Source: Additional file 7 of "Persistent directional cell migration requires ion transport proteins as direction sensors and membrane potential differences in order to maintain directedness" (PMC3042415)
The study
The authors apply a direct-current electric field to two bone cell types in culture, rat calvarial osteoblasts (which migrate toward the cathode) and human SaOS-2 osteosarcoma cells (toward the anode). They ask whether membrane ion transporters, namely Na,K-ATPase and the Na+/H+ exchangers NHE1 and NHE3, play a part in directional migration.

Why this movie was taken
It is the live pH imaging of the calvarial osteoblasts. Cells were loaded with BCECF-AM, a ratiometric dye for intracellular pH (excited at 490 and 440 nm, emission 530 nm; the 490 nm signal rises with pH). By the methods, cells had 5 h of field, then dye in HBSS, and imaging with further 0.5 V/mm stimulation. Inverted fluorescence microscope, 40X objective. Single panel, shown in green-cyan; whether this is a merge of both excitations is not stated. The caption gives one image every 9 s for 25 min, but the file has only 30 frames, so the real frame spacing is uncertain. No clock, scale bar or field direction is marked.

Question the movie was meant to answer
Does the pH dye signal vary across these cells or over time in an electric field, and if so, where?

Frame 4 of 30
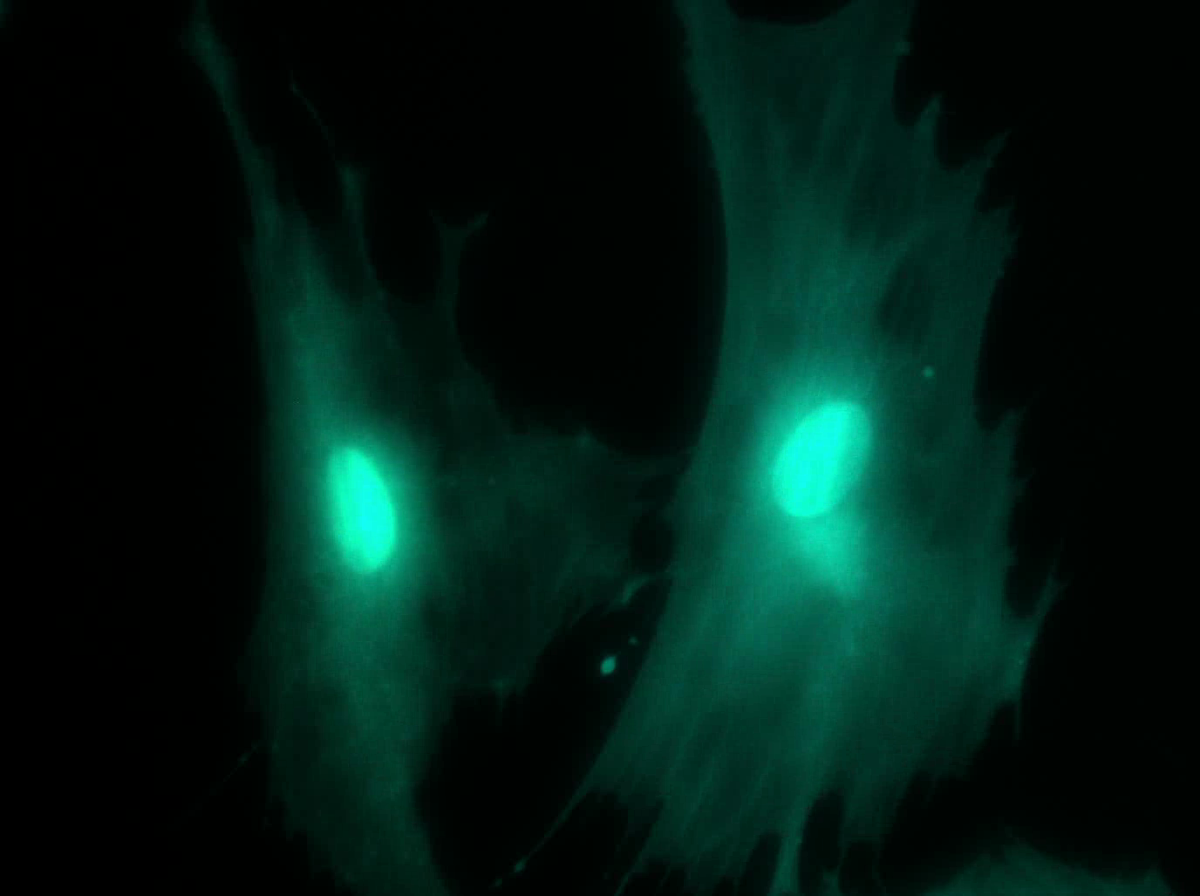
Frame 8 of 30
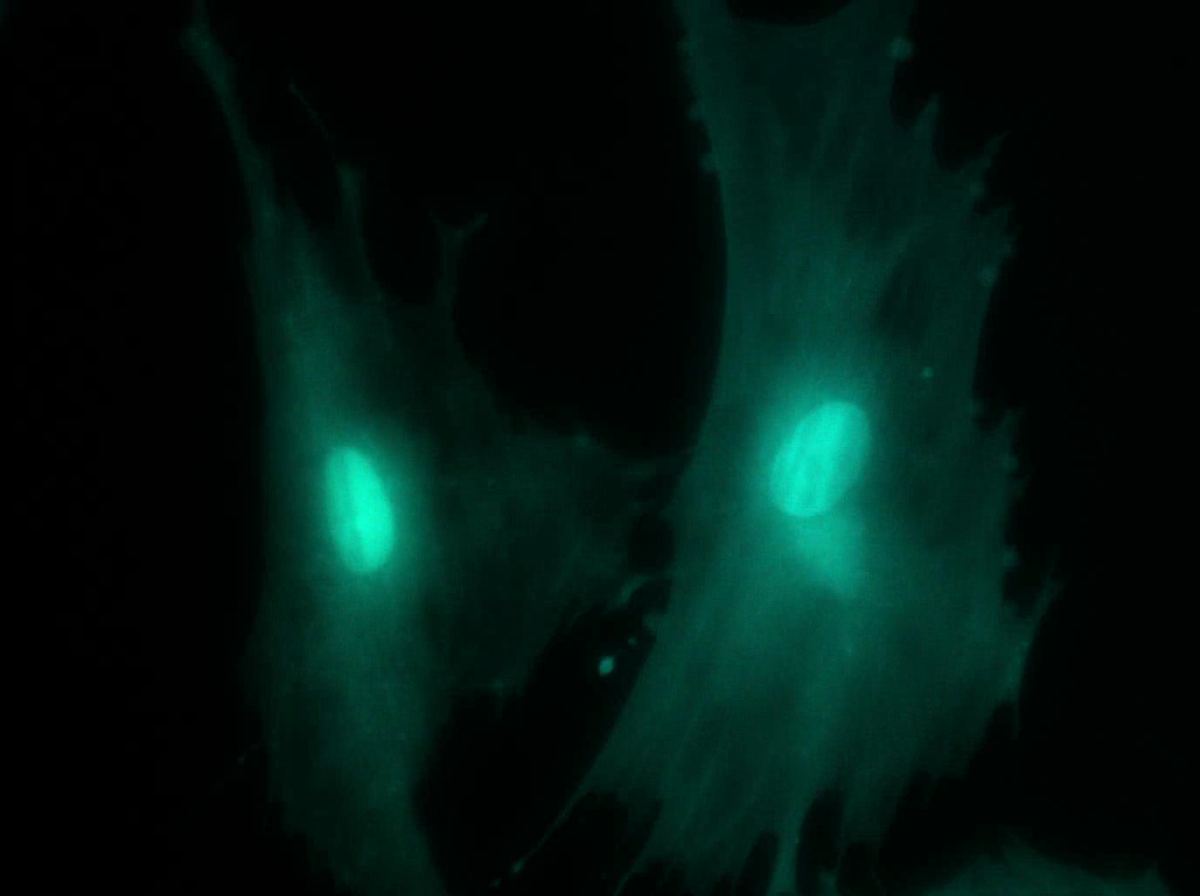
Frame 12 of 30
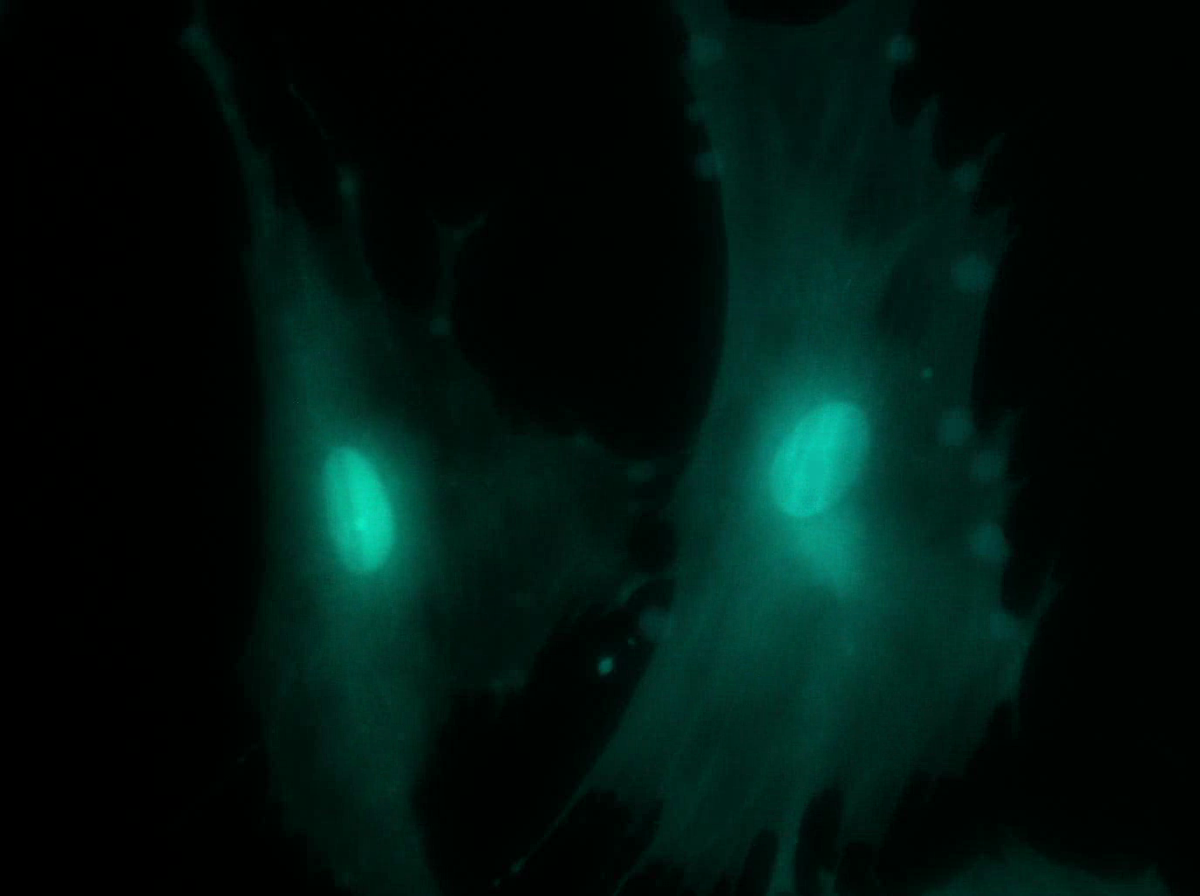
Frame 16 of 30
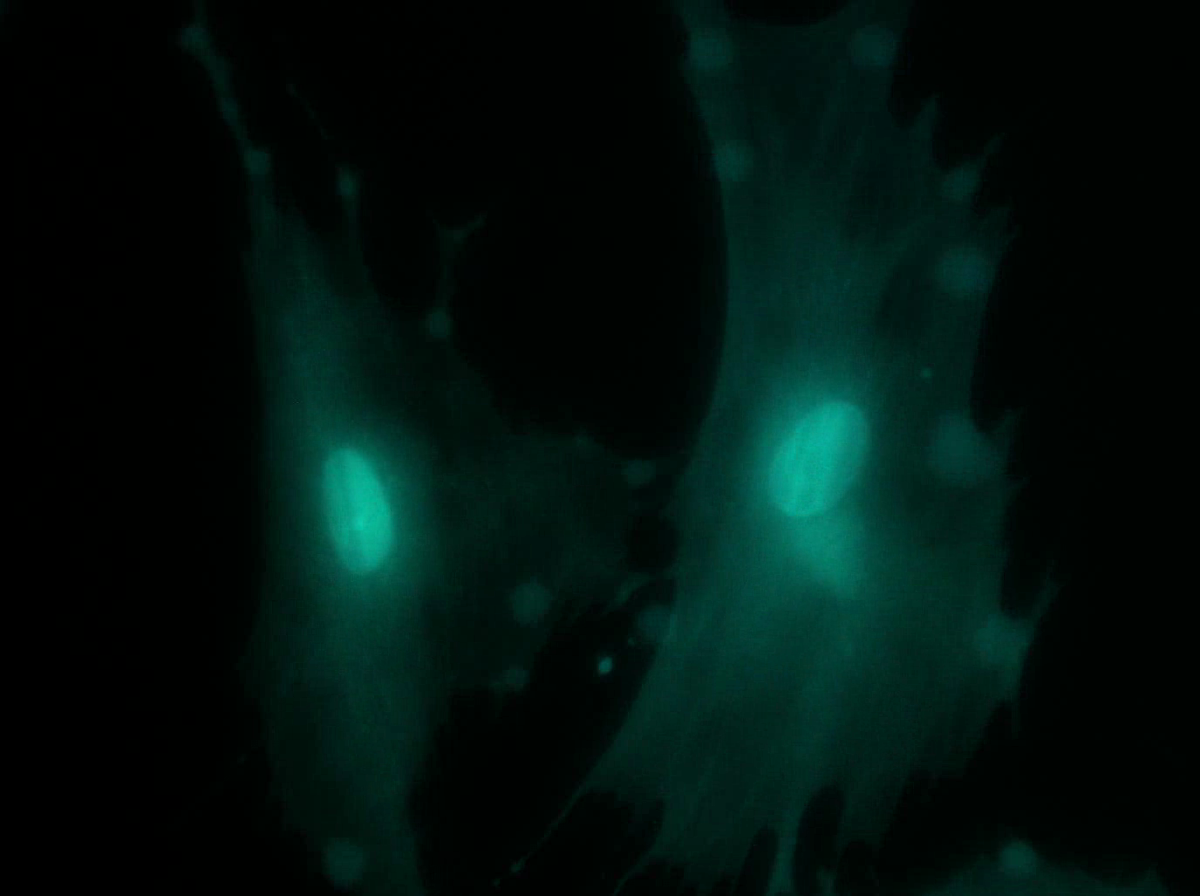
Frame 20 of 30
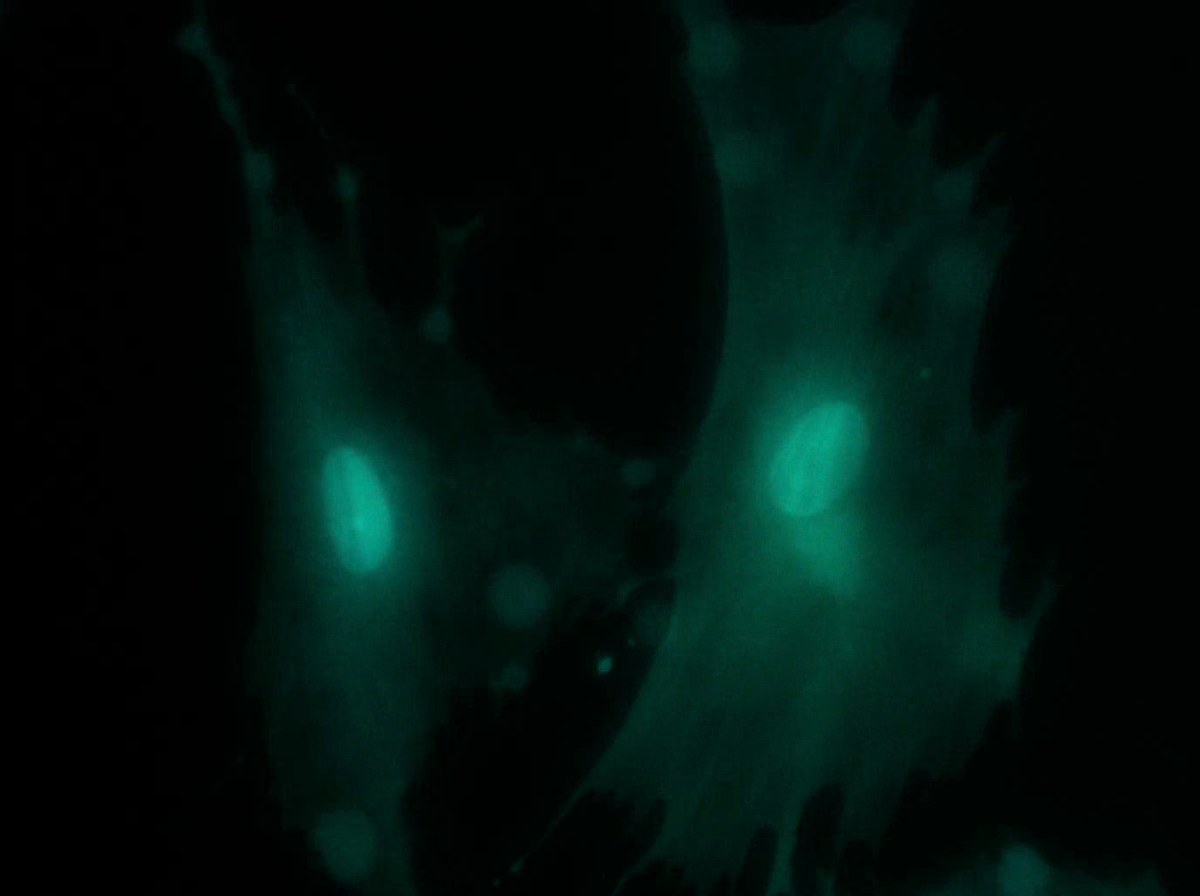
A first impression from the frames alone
Blebs have a bluer balance than the cytoplasm they grow from, and may be separate acidic compartments. Seen: the round blebs in frames 11 to 16 look bluer than the adjacent cell body; by frame 17 the lower remaining bleb looks greener, along with the cell. Inference: if the two components are the two excitations, bleb interiors were more acidic or exchanged protons poorly with the body, perhaps through narrow necks or because membrane without cortex lacks active NHE1, which is known to bind the cortex through ERM proteins. The later joint shift would mean that the bleb was still connected. Out-of-focus light or chromatic focus shift in blebs that rise above the lamella is a serious alternative.

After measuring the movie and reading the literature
Cell blisters look slightly bluer than nearby cytoplasm
In a pH-dye movie, all nine round blisters tracked on one bone cell were on average about 7% bluer than equally bright thin cytoplasm of that cell for a few frames, but on average no bluer than its thick centre, so the movie does not show that they are separate acidic pockets.

First, what could not be tested. The movie merges two excitations without saying which is blue, and I found no calibration, raw channels, focal series or bleb bleaching. So the colour cannot be read as acid or alkaline, and a separate compartment cannot be demonstrated.

What is seen: the broad osteoblast grows round blebs from about frame 8. All nine tracked blebs are bluer than lamella of equal brightness in frames 12-15 (8 of 9 at frame 11), by 0.055-0.066 in blue/green ratio on average; the count falls to 6 of 9 by frame 18 and 4 of 9 by frame 20. The sites show no difference before blebs form. The reader's observation is therefore right for this cell. It does not extend further: in three blebs outside the cell, the excess at matched brightness is inconsistent, and the other two movies have no pH signal.

The step is only 1-1.5 colour levels of a compressed file. Five encoders run on synthetic movies produced no sustained effect of this size, though the coarsest gave up to 0.027; a planted excess survived. The actual codec is unknown. Channels are aligned and bleb widths similar.

The acidic-compartment interpretation is not supported. On average the blebs are no bluer than the thick bright body of their own cell, and 8 of 9 bleb sites later turn greener as the body does, while the left cell does not. This evidence has limits. Single blebs scatter from -0.030 to +0.040 around the body; 5 of 9 are bluer than the intermediate body by more than 0.02; two exceed even the bright body; one persistent bleb hardly shifts; the drops are spread over frames 15-20; and only four blebs still stand out at frame 18, three of which shift clearly. My reading, ordinary cytosol in a connected bleb seen against a greener, compression-flattened lamella, is an inference at about 45%. A brief, real pH difference from the lamella is possible but unproved.

The paper already names these structures "pH bubbles" and shows this field in Fig. 6B, calling their pH elevated in Results and Fig. 7 but decreased in the Discussion; the panel looks like intensity (inference). Figs 1, S1 and S2 show transporters in fixed cells, not in these blebs. The nearest independent work I opened reports distinct bleb calcium and fluidity, not pH. What remains is a modest colour ratio from one cell.

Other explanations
1. Separate acidic compartments, poor exchange or missing NHE1 (about 8%). For: 9/9 bluer than matched lamella at f12-15; blebs b and e exceed even the bright body. Against: mean not bluer than body; 8 of 9 sites shift with the cell. Untested: channel polarity, exchange, NHE1 and ezrin in blebs.
2. Real but modest bleb-to-lamella pH difference in connected blebs, either sign (about 15%). For: absent before blebs form, 9/9 at f12-15. Against: inconsistent in 3 blebs outside the cell; about one chroma step.
3. Codec chroma artefact alone (about 15%). For: size near one chroma step; plateau and stale blocks; bleb-to-bleb scatter. Against: with no planted excess, five encoders gave -0.024 to +0.027 and no sustained +0.055; a planted +0.06 came back at about +0.04 to +0.06 over f11-15. The strongest encoder did give up to 7/9 positive and +0.027 at f12, and the real codec is unknown.
4. Chromatic focus shift or motion between exposures (about 12%). For: blebs rise out of plane. Against: no G-B displacement, similar widths. No focal series.
5. Bleaching: may give the slow blueward drift shared by both cells, not the bleb excess.
Remaining about 5%: other.

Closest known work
Nearest: PMC3042415 (source, opened): same blebs, claimed as sites of altered pH; gives no quantified ratio and contradicts itself on sign. Left as new here: only a count-based colour ratio for nine blebs on one cell, of unknown pH meaning.
PMC7817837 (opened in passages): expanding blebs have raised calcium and more fluid cytoplasm than retracting ones; same idea of a distinct bleb interior, but calcium, not pH; DLD1 cells.
PMC13083957 (opened in passages): expanding-bleb cytoplasm differs in Ca2+, CaMKII, Mena; no passage on pH returned.
PMC4749172 (opened by keyword only, a check: no match for intracellular pH, NHE, pH bubbles): blebbing cells in electrotaxis.
PMC10011449 (abstract only): NHE1-ezrin-actin link; supports the premise only.
No search result reported a BCECF ratio in blebs.

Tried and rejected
- Brightness as sole cause: rejected for the broad cell; not rejected for the 3 other blebs.
- Channel misregistration, unequal blur: not seen.
- Stale codec blocks as full cause: fresh lamella is still greener.
- Codec null and positive control: null does not reproduce a sustained effect, planted effect recovered. A check returned nothing and is not used.
- Same sites before blebs form: no difference.
- My own claim that blebs match the body: kept for the mean only; per-bleb test shows scatter.
- Other movies: no ratio available.

